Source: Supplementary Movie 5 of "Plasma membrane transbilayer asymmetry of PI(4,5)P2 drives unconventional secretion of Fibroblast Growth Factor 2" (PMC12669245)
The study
The authors use artificial membrane vesicles and cultured CHO-K1 cells to test whether the distribution of the lipid PI(4,5)P2 between the two membrane leaflets matters for how Fibroblast Growth Factor 2 (FGF2) crosses membranes.

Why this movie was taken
It is a control. It shows a giant unilamellar vesicle (cell-free) with plasma membrane-like lipids and 5 mol% PI(4,5)P2 in both leaflets, treated with Mg2+, ATP and the lipid kinase PIP5K1C, washed, immobilised, then given 200 nM FGF2-GFP. Confocal, four panels: top left, red, Rhodamine-PE (membrane marker); top right, green, FGF2-GFP; bottom left, grey, Alexa-647, a small (about 1 kDa) tracer dye added outside, which can enter the lumen if the membrane is permeated; bottom right, merge. The printed clock (h:min:s) counts from FGF2-GFP addition and runs from 00:33:00 to 01:27:30, about 30 s per frame. Scale bar probably 10 µm, as stated for the companion movies.

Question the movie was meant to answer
In this control vesicle, how do FGF2-GFP at the membrane and the tracer inside the vesicle behave over time, and does the tracer enter, and if so when?

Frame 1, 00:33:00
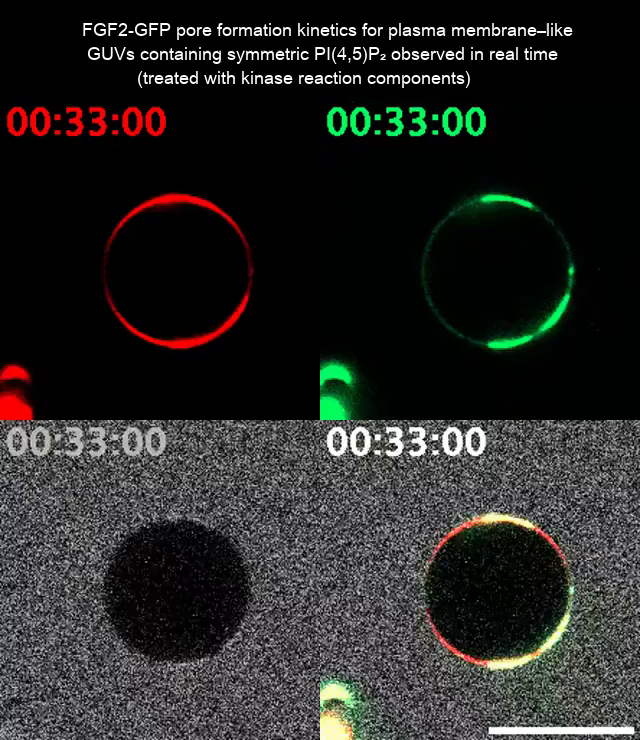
This cell-free system reduces FGF2 secretion to a protein and a lipid bilayer. In cells, FGF2 skips the ER–Golgi route: it binds PI(4,5)P2 on the plasma membrane's inner leaflet, oligomerises and is thought to open a lipid-lined, toroidal pore, and heparan sulfate chains capture it outside. Here the topology is inverted, so FGF2-GFP added outside meets the vesicle's outer leaflet as it would the cytoplasmic face. Because PI(4,5)P2 is in both leaflets, the kinase treatment mainly controls for exposure to the reaction components. The experiment asks whether bound FGF2 permeates this symmetric bilayer, with Alexa-647 entry as the readout.

At 33 min FGF2-GFP has already bound, but the membrane is still a barrier. The lumen excludes the tracer almost completely against the bright surroundings, so no pore has let detectable dye through. FGF2-GFP is concentrated in sharp-edged arcs at one pole and along the opposite flank, with only faint signal between, while Rhodamine-PE traces a closed bilayer. The patches probably reflect lipid domains enriched in PI(4,5)P2, or protein clusters; orientation-dependent excitation could contribute to the Rhodamine-PE unevenness, but explains the abrupt FGF2 edges poorly. Brightness alone cannot reveal oligomer size. The vesicle is roughly 10 µm across if the bar is 10 µm.

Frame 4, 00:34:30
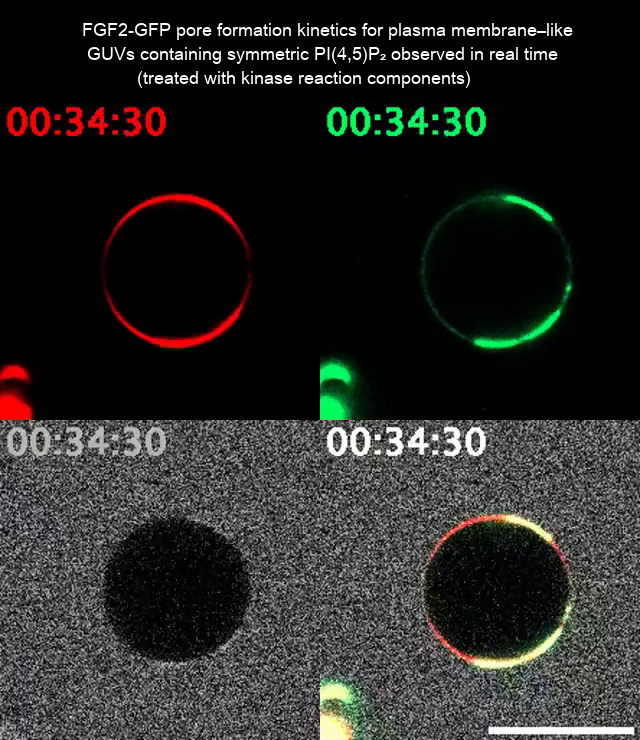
The FGF2-GFP patches travel around the vesicle while the membrane still holds the tracer out. The arcs and the small spot between them all slide the same way round, the pole-side patch moving toward the flank, by roughly 10–18°, barely at first and mostly in the last half minute. They keep their sharp edges, so bound FGF2 behaves as lasting assemblies or domains rather than protein freely mixing across the surface. The shared direction suggests that the bilayer is turning or flowing and carrying them along. The unequal shifts could reflect a tilted rotation axis or some independent drift of the patches.

Rhodamine-PE keeps its bright poles and dim flanks broadly in place, which fits orientation-dependent excitation. Its sharp edge beneath the flank patch, however, moves about 10° along with the FGF2 edge. Part of the lipid signal therefore tracks the patch, through a shared domain or GFP bleed-through.

The lumen stays as dark in Alexa-647 as before, so dense FGF2 clustering at the membrane has not yet produced detectable permeation.

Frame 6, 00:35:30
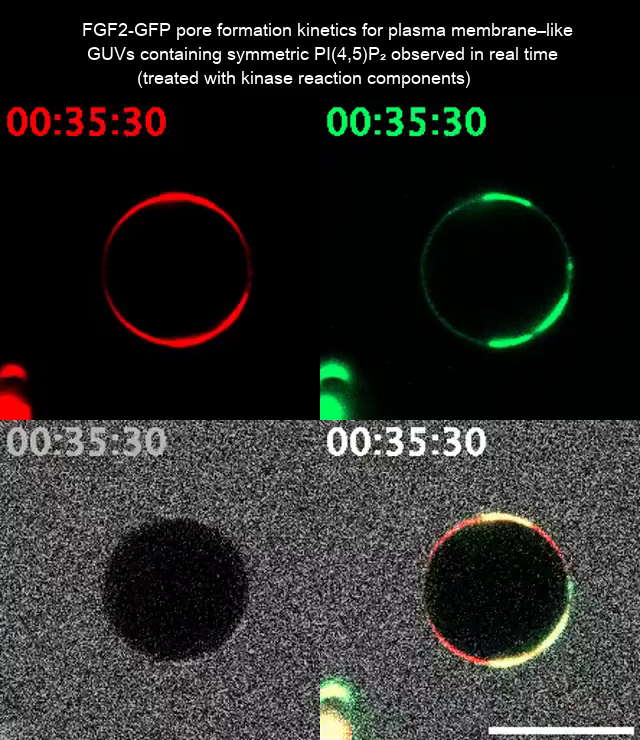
The FGF2-GFP patches turn back the way they came, on a membrane that still excludes the tracer. Both arcs and the small spot retreat by roughly 12–17°, quickly in the first half minute and then more slowly, and end within a few degrees of where they stood at 33:00. The vesicle is therefore rocking rather than turning steadily, which fits random rotation: a freely suspended 10 µm vesicle would turn by about this much in 30 s from Brownian motion alone, although immobilisation should restrain it. Directed membrane flow becomes less likely.

The patches stay apart and none spreads or fuses. The larger arc shows a thin gap that moves with it, so it is probably two neighbouring patches. The pole-side patch again moves slightly more than the lowest one, as expected if the rotation axis is tilted, though independent drift is not excluded.

The Rhodamine-PE edge beneath the flank patch returns together with the FGF2 edge, so this part of the lipid signal again tracks the patch.

Alexa-647 in the lumen shows no rise above noise, so clustered FGF2 has still produced no detectable permeation.

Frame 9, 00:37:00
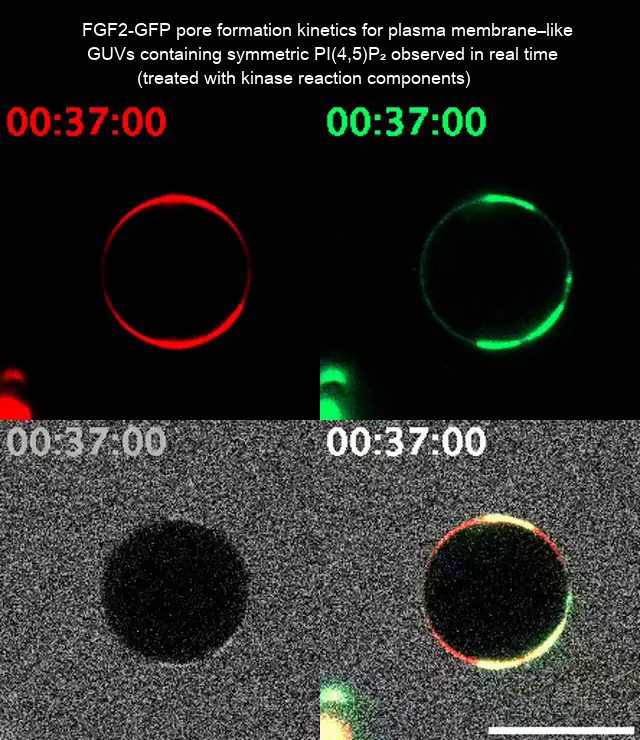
The FGF2-GFP patches keep rocking on a membrane that still keeps the tracer out. They first slip back a few degrees further, swing toward the flank by roughly 11–17° within about half a minute, then partly retreat or hold. The small spot and the larger double arc end about 7–9° ahead of their 35:30 positions, while the pole-side patch ends almost where it began. This second reversal strengthens random turning over continuous flow. The unequal net shifts leave room for a tilted axis or for the patches drifting separately in a fluid bilayer.

The Rhodamine-PE edge on the lower flank moves with the FGF2 patch again, supporting a shared domain or GFP bleed-through there.

The patches neither fuse nor disperse, and Alexa-647 in the lumen does not rise detectably, so no permeation is evident at 37 min.

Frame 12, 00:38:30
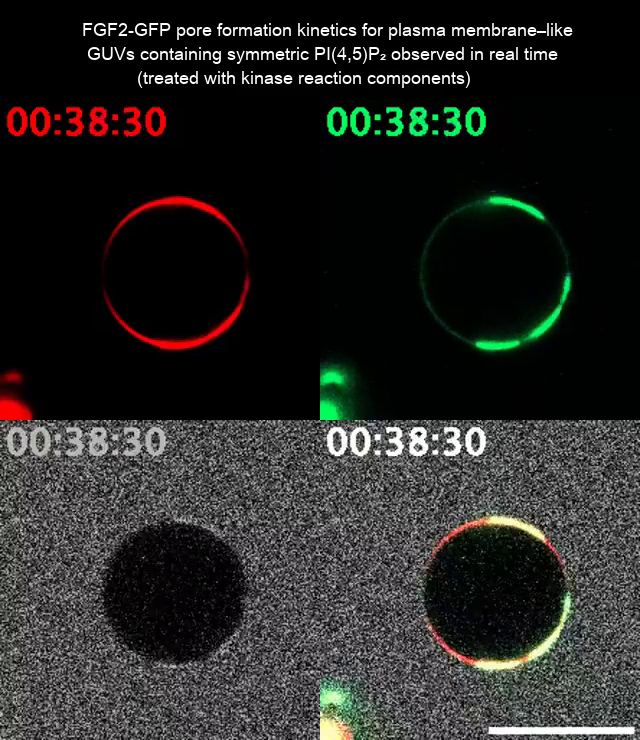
A third FGF2-GFP patch now takes shape between the other two. The small spot on the flank, already somewhat longer at 37 min, becomes an arc of roughly 20°, mostly in one 30 s step at 38:00. It extends toward the larger double arc and almost closes the gap without clearly merging. The likeliest reading is that a wider domain, at first only grazed by the confocal section, has moved further into it: the vesicle outline narrows by about 1% in the same step, and the pole-side patch advances by about 5–10° while the lowest patch barely moves. Recruitment of more FGF2, or fusion with small clusters out of focus, could also enlarge the patch, and one optical plane cannot separate these. The unequal movement favours tilting or independent drift over simple rotation about the viewing axis.

Rhodamine-PE brightens slightly beneath the new arc, again fitting a shared lipid domain or GFP bleed-through. At 38:00 a small Rhodamine-PE-positive body also appears inside the lumen, close to the membrane of the lower flank, and is gone from the section by 38:30.

Alexa-647 still does not accumulate in the lumen, so this larger visible FGF2 assembly has produced no detectable permeation by 38.5 min.

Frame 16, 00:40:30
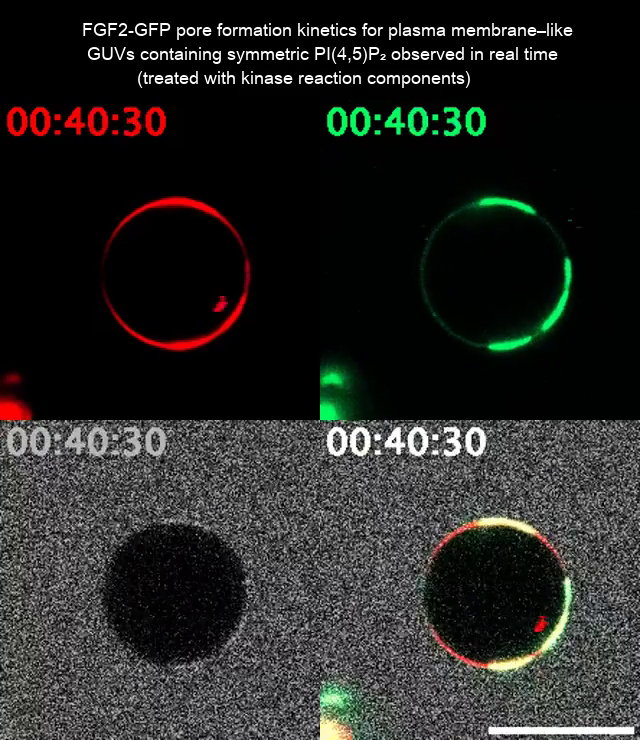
The sealed lumen again shows a small Rhodamine-PE-positive body, now clearly moving. A similar one was seen at 38:00; at 40:00 it lies beneath the membrane of the FGF2-poor side and, if it is the same body, about 7 µm away on the other side at 40:30. It is probably a lipid aggregate or tiny vesicle trapped during vesicle formation, since Brownian motion could carry a body of roughly half a micrometre or less that far in 30 s; motion during scanning would explain its jagged outline. It carries no visible FGF2-GFP. If it contains accessible PI(4,5)P2, this fits FGF2 not having reached the lumen, but its composition is unknown.

On the membrane, the FGF2-GFP patches swing back, go forward by 40:00, then swing back again, ending roughly 8–13° behind their 38:30 positions. They move nearly together, so whole-vesicle rocking now looks likelier than the independent drift I favoured earlier.

The lumen remains dark in Alexa-647, so the clusters have still produced no detectable permeation at 40.5 min.

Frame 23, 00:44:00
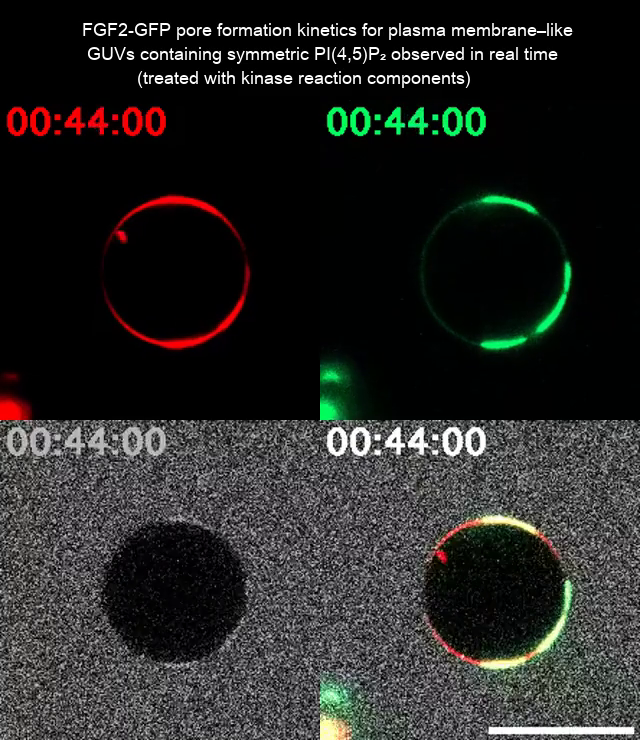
The FGF2-GFP patches settle while the bilayer stays sealed. They swing forward once more, by about 5–10° by 42:00, and then hold, the pole-side patch alone slipping back; net shifts over three and a half minutes are only about 2–5°, and the patches neither spread nor merge. Even the narrow gap between the two flank patches persists. The vesicle has therefore rocked less than it did earlier, perhaps by chance or because it is held more firmly, and the assemblies outlast the motion that carried them. One flank patch is rich in FGF2-GFP but weak in Rhodamine-PE, so bleed-through alone cannot set the lipid signal.

The Rhodamine-PE-positive body keeps wandering through the lumen. It appears at 41:30, shows faintly at 43:30, and lies just inside the FGF2-poor flank at 44:00, disappearing from the section in between. If it is one body, that supports free diffusion in a fluid interior, and it still carries no visible FGF2-GFP.

Luminal Alexa-647 does not rise detectably, so bound, clustered FGF2 has still not measurably permeated this membrane by 44 min.

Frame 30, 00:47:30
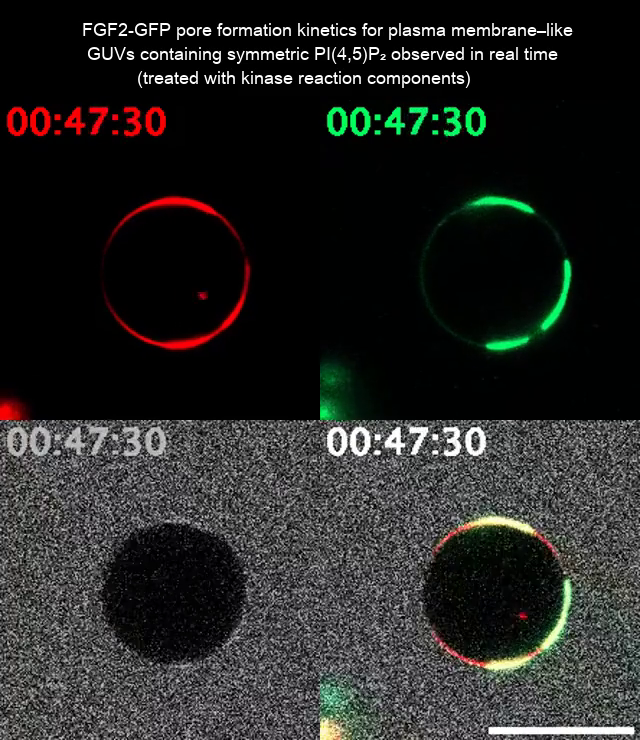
The two neighbouring FGF2-GFP patches on the flank now appear to have joined, while the bilayer remains sealed. The gap that persisted through 44:00 is still just visible at first, but by about 46:00 it has closed, and one continuous arc remains at 47:30. The joined arc is about as long as the pair was, roughly 60–63°. Two fluid domains coalescing, which would reduce line tension at their shared border, would give this. A slight tilt could also bring an existing bridge into the section, and because the patches are near the top of the display range, a little more FGF2 in the gap could hide it. The upper part stays poorer in Rhodamine-PE, so the joined patch is not uniform in lipid signal. The patches shift together by a few degrees and stay separate. The pole-side patch is slightly longer, by about 2–3°, mainly on its FGF2-poor side.

The Rhodamine-PE-positive body comes and goes in the section and moves only about 1 µm in the last 30 s, still consistent with diffusion in the lumen.

Luminal Alexa-647 shows no detectable rise, so the larger continuous FGF2 patch has not measurably permeated the membrane by 47.5 min.

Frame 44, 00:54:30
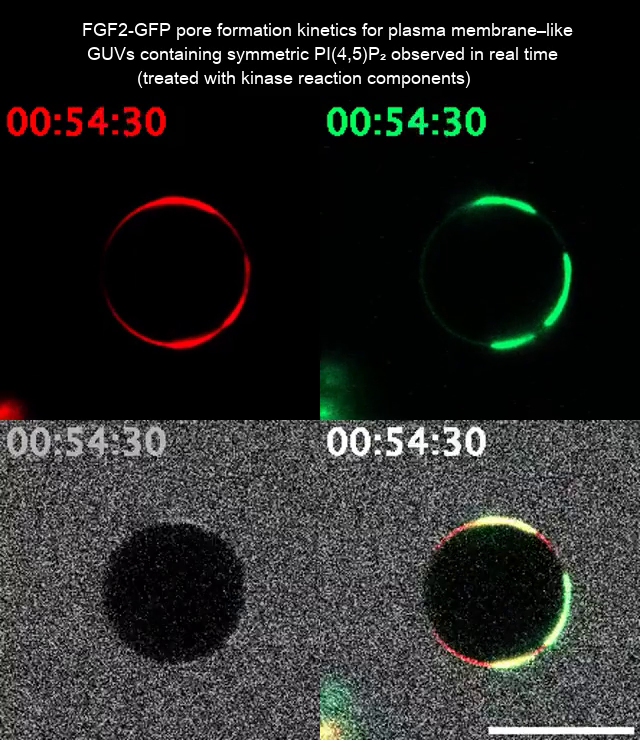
The FGF2-GFP assemblies move little on an intact bilayer, but the membrane around them keeps changing. Over seven minutes the joined flank patch keeps its length and stays continuous, which makes lasting coalescence likelier than a passing tilt, although one plane cannot prove it. The FGF2-poor membrane meanwhile goes on losing signal: its Rhodamine-PE falls by about a fifth to a quarter in this interval, against about a tenth in the unsaturated part of the flank patch. Lipid sorting toward the patches would do this; so would bleaching with some GFP bleed-through.

The flank patch and its lower neighbour drift together by only about 4–5°, keeping the gap between them, while the pole-side patch stays almost still or moves slightly the other way. Simple turning about the viewing axis would move all three equally, so a small tilt or slow domain drift probably contributes, and the whole-vesicle rocking I favoured at 40:30 is not the full explanation.

The Rhodamine-PE-positive body crosses the section near the pole at 50:00, beside the FGF2-poor membrane at 51:30 and deeper in the lumen at 53:00, still without visible FGF2-GFP.

Luminal Alexa-647 remains at its starting darkness, so more than 20 minutes of clustered FGF2 in view have produced no detectable permeation by 54.5 min.

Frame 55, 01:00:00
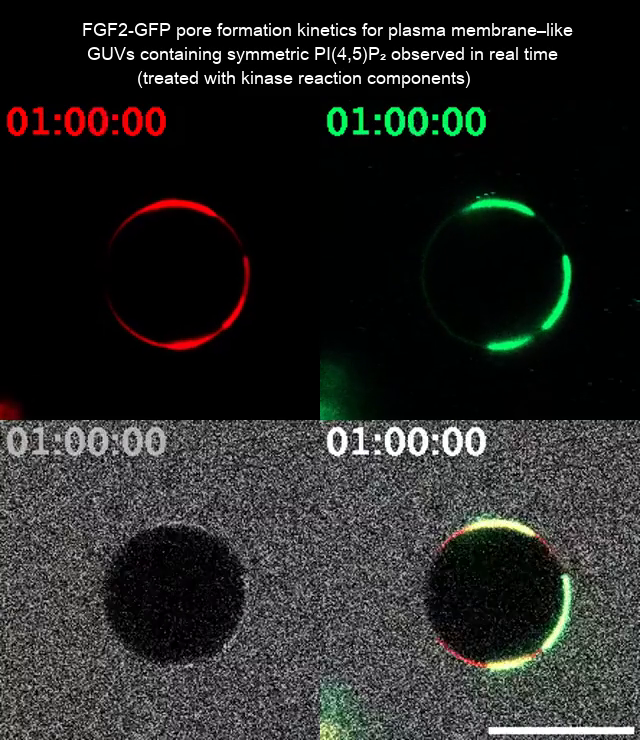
The FGF2-GFP domains stay separate on an intact bilayer, and one of them is slowly extending. The joined flank patch holds its place and does not split, which further supports lasting coalescence, while the lowest patch shifts by about 3°. The pole-side patch now covers about 57°, against about 44° at 33 min, its end on the FGF2-poor side having crept outward. Slow lateral recruitment or domain coarsening would do this, though a gradual tilt cannot be excluded, so this domain at least is not yet at a plateau.

FGF2-GFP-positive particles, seen only now and then in the first minutes, pass through the surroundings more often. One touches the FGF2-poor flank at 58:00 and several lie just outside the pole-side patch at 60:00. They are probably drifting protein aggregates or membrane fragments carrying FGF2. The flank contact is gone by 59:00 and leaves no lasting patch, so the movie does not show such particles building the domains. Whether those beside the pole-side patch are attached cannot be told from this frame.

Luminal Alexa-647 stays dark without a rise above noise, so 60 min after FGF2-GFP addition no permeation is detectable.

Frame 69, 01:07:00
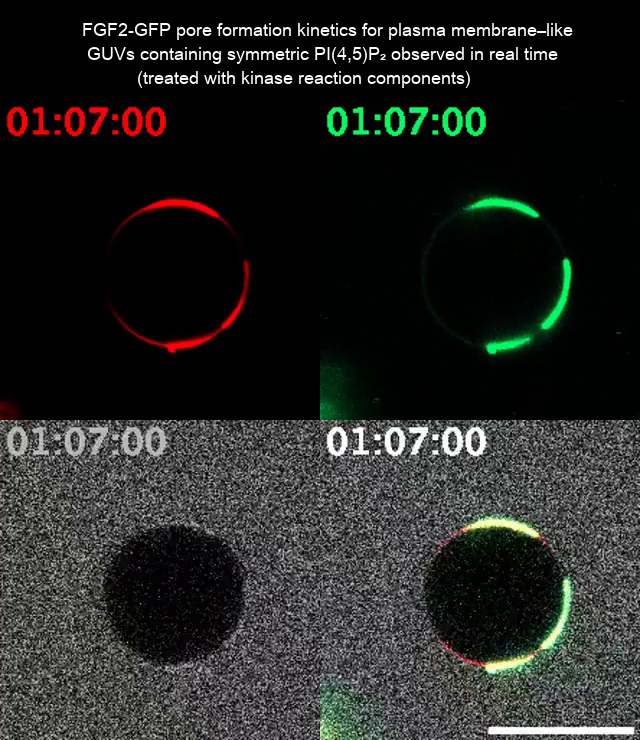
Membrane-bound FGF2-GFP may now be helping a second piece of lipid dock on the vesicle, whose bilayer still holds. A body about 1 µm across, positive for both Rhodamine-PE and FGF2-GFP, passes nearby at 66 min. At 67 min a similar body sits on the outer face, at the far end of the lowest patch. If it is the same one, it moved about 6 µm in a minute, which Brownian motion allows. FGF2 might bridge the two membranes, but chance contact or a local outward bud is also possible; the next frames must show whether it stays.

The Rhodamine-PE-positive body in the lumen reappears several times, still without visible FGF2-GFP. If the two bodies have similar lipids, that contrast supports FGF2 being confined outside. The particles beside the pole-side patch were gone by 61 min, so they were not stably attached.

The three patches shift only a few degrees and luminal Alexa-647 stays dark, so no permeation is detectable.

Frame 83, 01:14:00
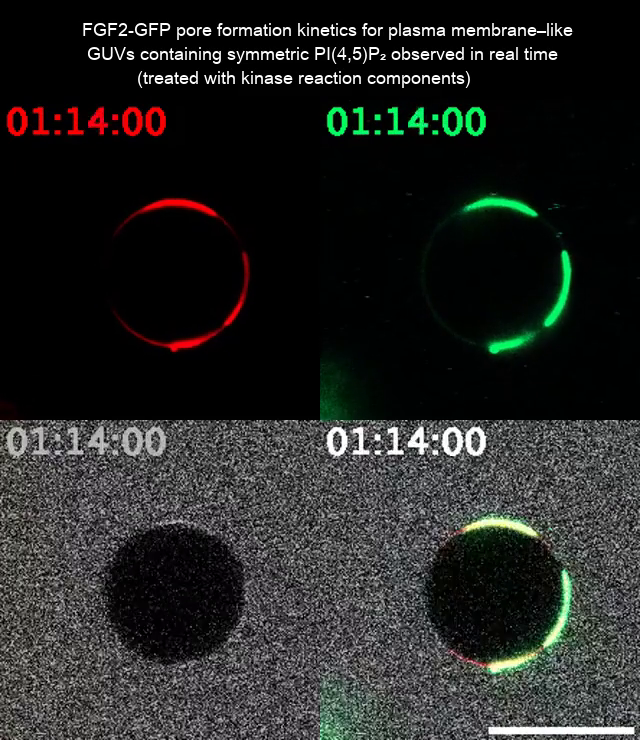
The small lipid body seen at 67 min has stayed on the vesicle's outer face for seven minutes, so it is attached rather than making a chance contact. It remains at the far end of the lowest FGF2-GFP patch and shifts with it by only about 2°, positive for both FGF2-GFP and Rhodamine-PE. FGF2 bridging two PI(4,5)P2-containing membranes could hold it, but a bud at a domain edge, where line tension favours curvature, fits equally well. Another double-positive body passes at a distance at 68 min, so the one seen at 66 min need not be the one that attached.

The flank patch moves about 3–6° and the pole-side patch about 2–3°, all in the same direction, without merging. The lowest patch's end facing the flank patch has blurred, probably because its border now slants through the section.

Luminal Alexa-647 shows no detectable rise, so neither the clusters nor the attached body has measurably breached the bilayer by 74 min.

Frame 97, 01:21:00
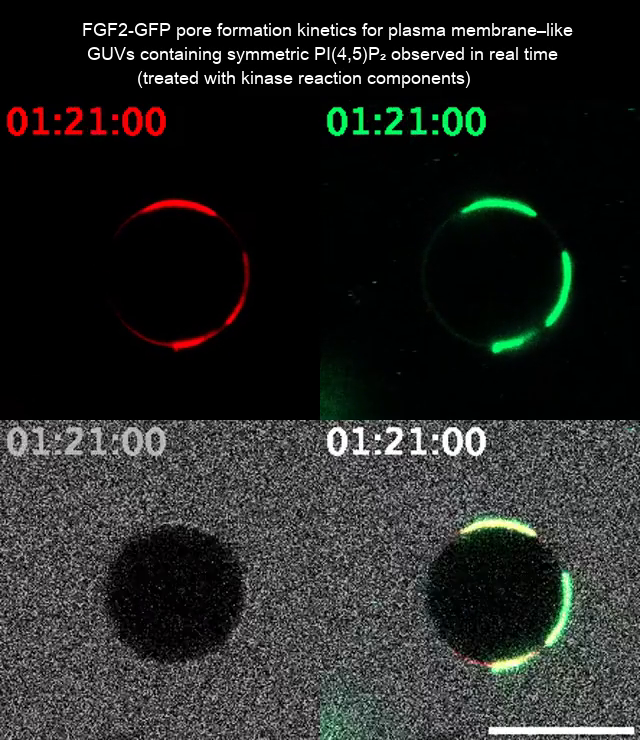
The bilayer stays sealed while FGF2-GFP and lipid go on rearranging slowly. All three patches hold their positions to within a few degrees over seven minutes and none merges or splits. The pole-side patch still lengthens slightly, by about 2–3° to roughly 64°, and it now ends more sharply. The FGF2-poor membrane has meanwhile lost about four fifths of the Rhodamine-PE signal it had at 33 min, while the unsaturated part of the flank patch has lost only about a fifth of its 44 min level, so the contrast between patch and surroundings keeps rising.

The clearest local change is at the lowest patch. Its attached lipid body protrudes less in both FGF2-GFP and Rhodamine-PE by 81 min, leaving only a blunt tip. It may have partly turned out of the focal plane, flattened against the membrane or, if it was a bud, been drawn back into it; a single section cannot tell these apart. The blur on the same patch's other end has widened, leaving a shorter crisp stretch, which favours a slight tilt.

Luminal Alexa-647 does not rise detectably, so the changes around the attached body come with no measurable leak.

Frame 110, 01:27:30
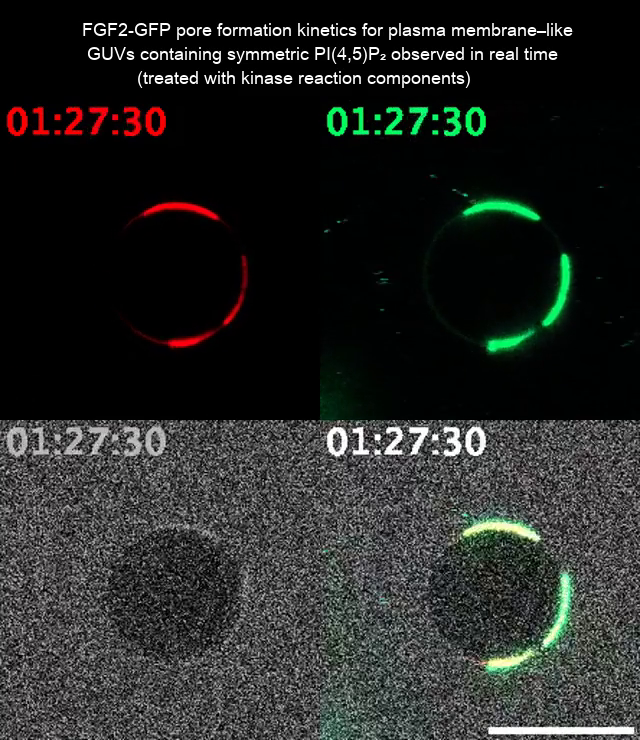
The barrier gives way at last. Luminal Alexa-647 stays at baseline through 86:30, has doubled by 87:00, about 12% of the way to the outside level, and reaches about 56% at 87:30. It rises evenly across the lumen while the surroundings keep their brightness, so tracer really is entering, and display scaling does not explain it. The FGF2-GFP patches, stable for most of an hour, neither fuse nor break up as the dye comes in, so they show no visible trigger. FGF2-GFP itself does not accumulate in the lumen. Rhodamine-PE-positive patches stay in place, which argues against gross rupture, and the outline narrows by about 3% over these two frames, through focus shift or real shrinkage. The luminal Rhodamine-PE-positive body rests against the flank patch at 87:00, but it has touched the membrane before without a leak.

A rare, slow step within the bound FGF2, such as oligomers maturing into a toroidal pore, could open the membrane. The influx, with a time constant near 45 s, is too fast for one nanometre-wide pore, which would take tens of minutes; tens of such pores, or one defect a few tens of nanometres wide, would suffice. Late, FGF2-independent failure is also possible.

